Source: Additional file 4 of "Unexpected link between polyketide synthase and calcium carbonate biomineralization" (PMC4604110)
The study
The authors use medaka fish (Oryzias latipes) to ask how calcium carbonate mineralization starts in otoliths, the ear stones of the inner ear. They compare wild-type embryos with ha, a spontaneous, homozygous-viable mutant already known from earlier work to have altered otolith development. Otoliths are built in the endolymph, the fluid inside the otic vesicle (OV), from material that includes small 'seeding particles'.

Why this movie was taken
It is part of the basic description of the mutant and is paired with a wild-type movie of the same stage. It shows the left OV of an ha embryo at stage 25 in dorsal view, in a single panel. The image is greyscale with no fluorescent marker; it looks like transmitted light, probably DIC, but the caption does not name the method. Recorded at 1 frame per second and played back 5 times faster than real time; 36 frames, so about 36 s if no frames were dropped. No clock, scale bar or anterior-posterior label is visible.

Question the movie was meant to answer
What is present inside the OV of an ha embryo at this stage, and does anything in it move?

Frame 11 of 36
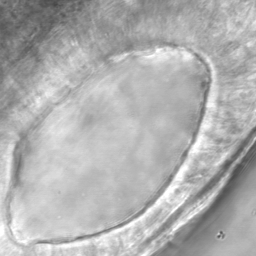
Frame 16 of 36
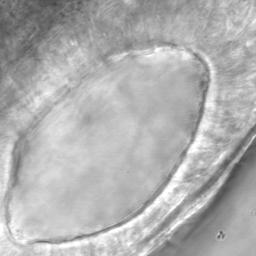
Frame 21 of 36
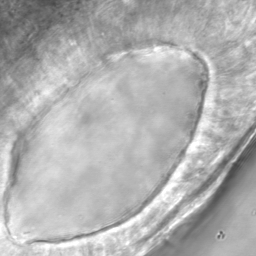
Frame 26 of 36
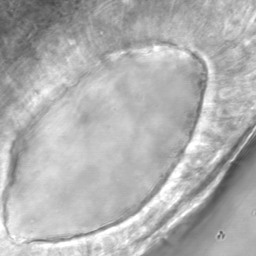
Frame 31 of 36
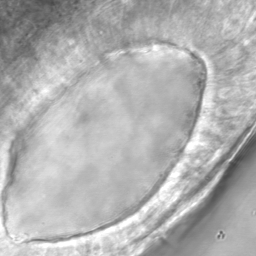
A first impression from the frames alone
Short rod-like object stays at the narrow pole and keeps changing orientation. Seen: dark material beside the tip wall appears as a streak in changing directions, or as a dot, from one second to the next. It stays in the tip region although other free specks leave the plane in a few seconds, and it shifts by more than its own length. Inference: it could be two seeding particles joined but not growing, a detached cilium or fibre, or a particle on a long flexible tether. In zebrafish, hair-cell kinocilia bind precursor particles at the vesicle poles, so a loosely held object at a pole would suggest that capture begins in ha but the product does not consolidate. Long residence favours a loose tether or confinement by the narrow wall; the displacement argues against a stiff cilium rooted in one place.

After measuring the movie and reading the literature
A small rod drifts freely by the wall
In the ear vesicle of one mutant fish embryo, one tiny elongated object near one end wanders along the wall as a freely floating particle clump would, with no detectable sign that it is tethered.

Otoliths start when seeding particles floating in the ear fluid gather over the sensory patches. The ha medaka mutant has the particles but no stone. The first reader saw a short rod lingering at the narrow end of an ha vesicle and suggested loose capture that fails to consolidate.

What cannot be tested comes first: what the rod is made of, how it moves faster than once a second, and whether it recurs. There is one ha movie and one such object.

The object is real. After removing embryo drift it can be followed in 33 of 33 consecutive frames, 3 to 35, and it is longer than the other specks, 5.4 against 3.3 pixels. Its direction changes between frames, but this needs care. The movie was taken on a scanning confocal microscope. The rod lies near the scan axis in 17 of 33 frames where 11 are expected, and other specks show the same excess. Scanning probably distorts some shapes, so the turning is real in outline, not angle by angle.

The residence argument fails. A separate round bright speck stays within 8 to 18 pixels of the rod through frames 18 to 35, and another persists in mid-lumen for about 20 frames, though most tracks are short. Lingering does not require a tether.

The motion fits a free body. Squared displacement grows to 15 s, steps are uncorrelated, and the rod travels 18 pixels from one wall to the next. A tether model fits no better than free diffusion (p = 0.62). The test would have caught a short tether in 82 to 100% of simulations, but a long slack one in at most 36%. Against my reading, the rod slows late and pauses in frames 27 to 32 (p = 0.04, not upheld over nine frames). Wall drag could do this.

The paper removes the main premise: medaka cilia are under 1 micrometre, kinocilia were not identified, and a mutant with paralysed cilia makes normal otoliths. Its electron micrographs of ha at this stage show seeding particles of suitable size, two lying together with a bead between. A floating pair is the simplest account, by inference; a shed filament is possible. The wild-type movie has no matching rod at the pole, but one compound speck moves freely there.

The paper already reports floating seeding particles in ha, citing this movie, and a later paste. Zebrafish otogelin mutants also keep unseeded particles in the lumen. What remains new is one tracked object: an ordinary example of a reported state, not evidence for capture.

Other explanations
1. Long flexible tether (about 12%). For: stays in the tip region, slows late, pauses in frames 27-32. Against: no plateau, moves from one wall to another; only short tethers are rejected.
2. Free cilium, membrane filament or cell fragment (about 13%). For: shape; TEM of ha shows elongated bodies and a strand beside a seeding particle. Against: nothing direct.
3. Round particle drawn out by line scanning (about 2% as the whole explanation). For: scan-axis excess in rod and other specks. Against: the rod is longer than other specks in the same scan although it moves less than the linked free specks (step rms 3.1 px against 4.8-6.4 px for most), and it is also long in oblique or vertical directions, as in frames 17 and 20.
4. Several specks in turn (about 2%). Against: 33 of 33 detections, steps at most 5.5 px, about 9 detections per frame in the whole lumen. A second speck lies beside it in frames 11-16, so a swap there is possible.
5. Rooted or beating cilium (about 1%). Against: the centre moves 17-18 px, about 3.5-5 um on the guessed scale; the paper gives cilia under 1 um.
Noise or embryo drift: excluded.

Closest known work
Nearest: PMC4604110 (source, opened in part): same movie, floating seeding particles in ha. Left as new: only that one elongated object can be tracked and moves like a free body.
PMC4360185 (opened by passages): zebrafish otogelin mutants keep unseeded otolith particles through the lumen. Same: free particles after failed seeding. Differs: species, gene, mineralised product, tether cilia present.
PMC3555896 (opened): zebrafish particles tether to kinocilia at the poles; most cilia immotile. This is the reader's premise, without support in medaka.
PMC6531356 (opened by passages): zebrafish pks1 mutants lack otoliths with diffuse Oc90; no particle tracking in the passages read.

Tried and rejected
The Ornstein-Uhlenbeck fit looked suggestive of confinement (LR 5.2, phi 0.89) until its null was simulated (p = 0.62). The frame 27-32 pause has p = 0.04, the nine-frame version 0.33. A pure tumbling reading of every angle was narrowed after the scan-axis test. Wild-type automatic tracking gave 78 detections per frame, mostly edge and texture residue, and is not used as a control; the wild-type follower locked onto a fixed bright patch and was discarded. Rays to the wall gave inconsistent distances, so none is quoted. The bright speck's elongation ratio in a check was numerically invalid and was replaced in a check.

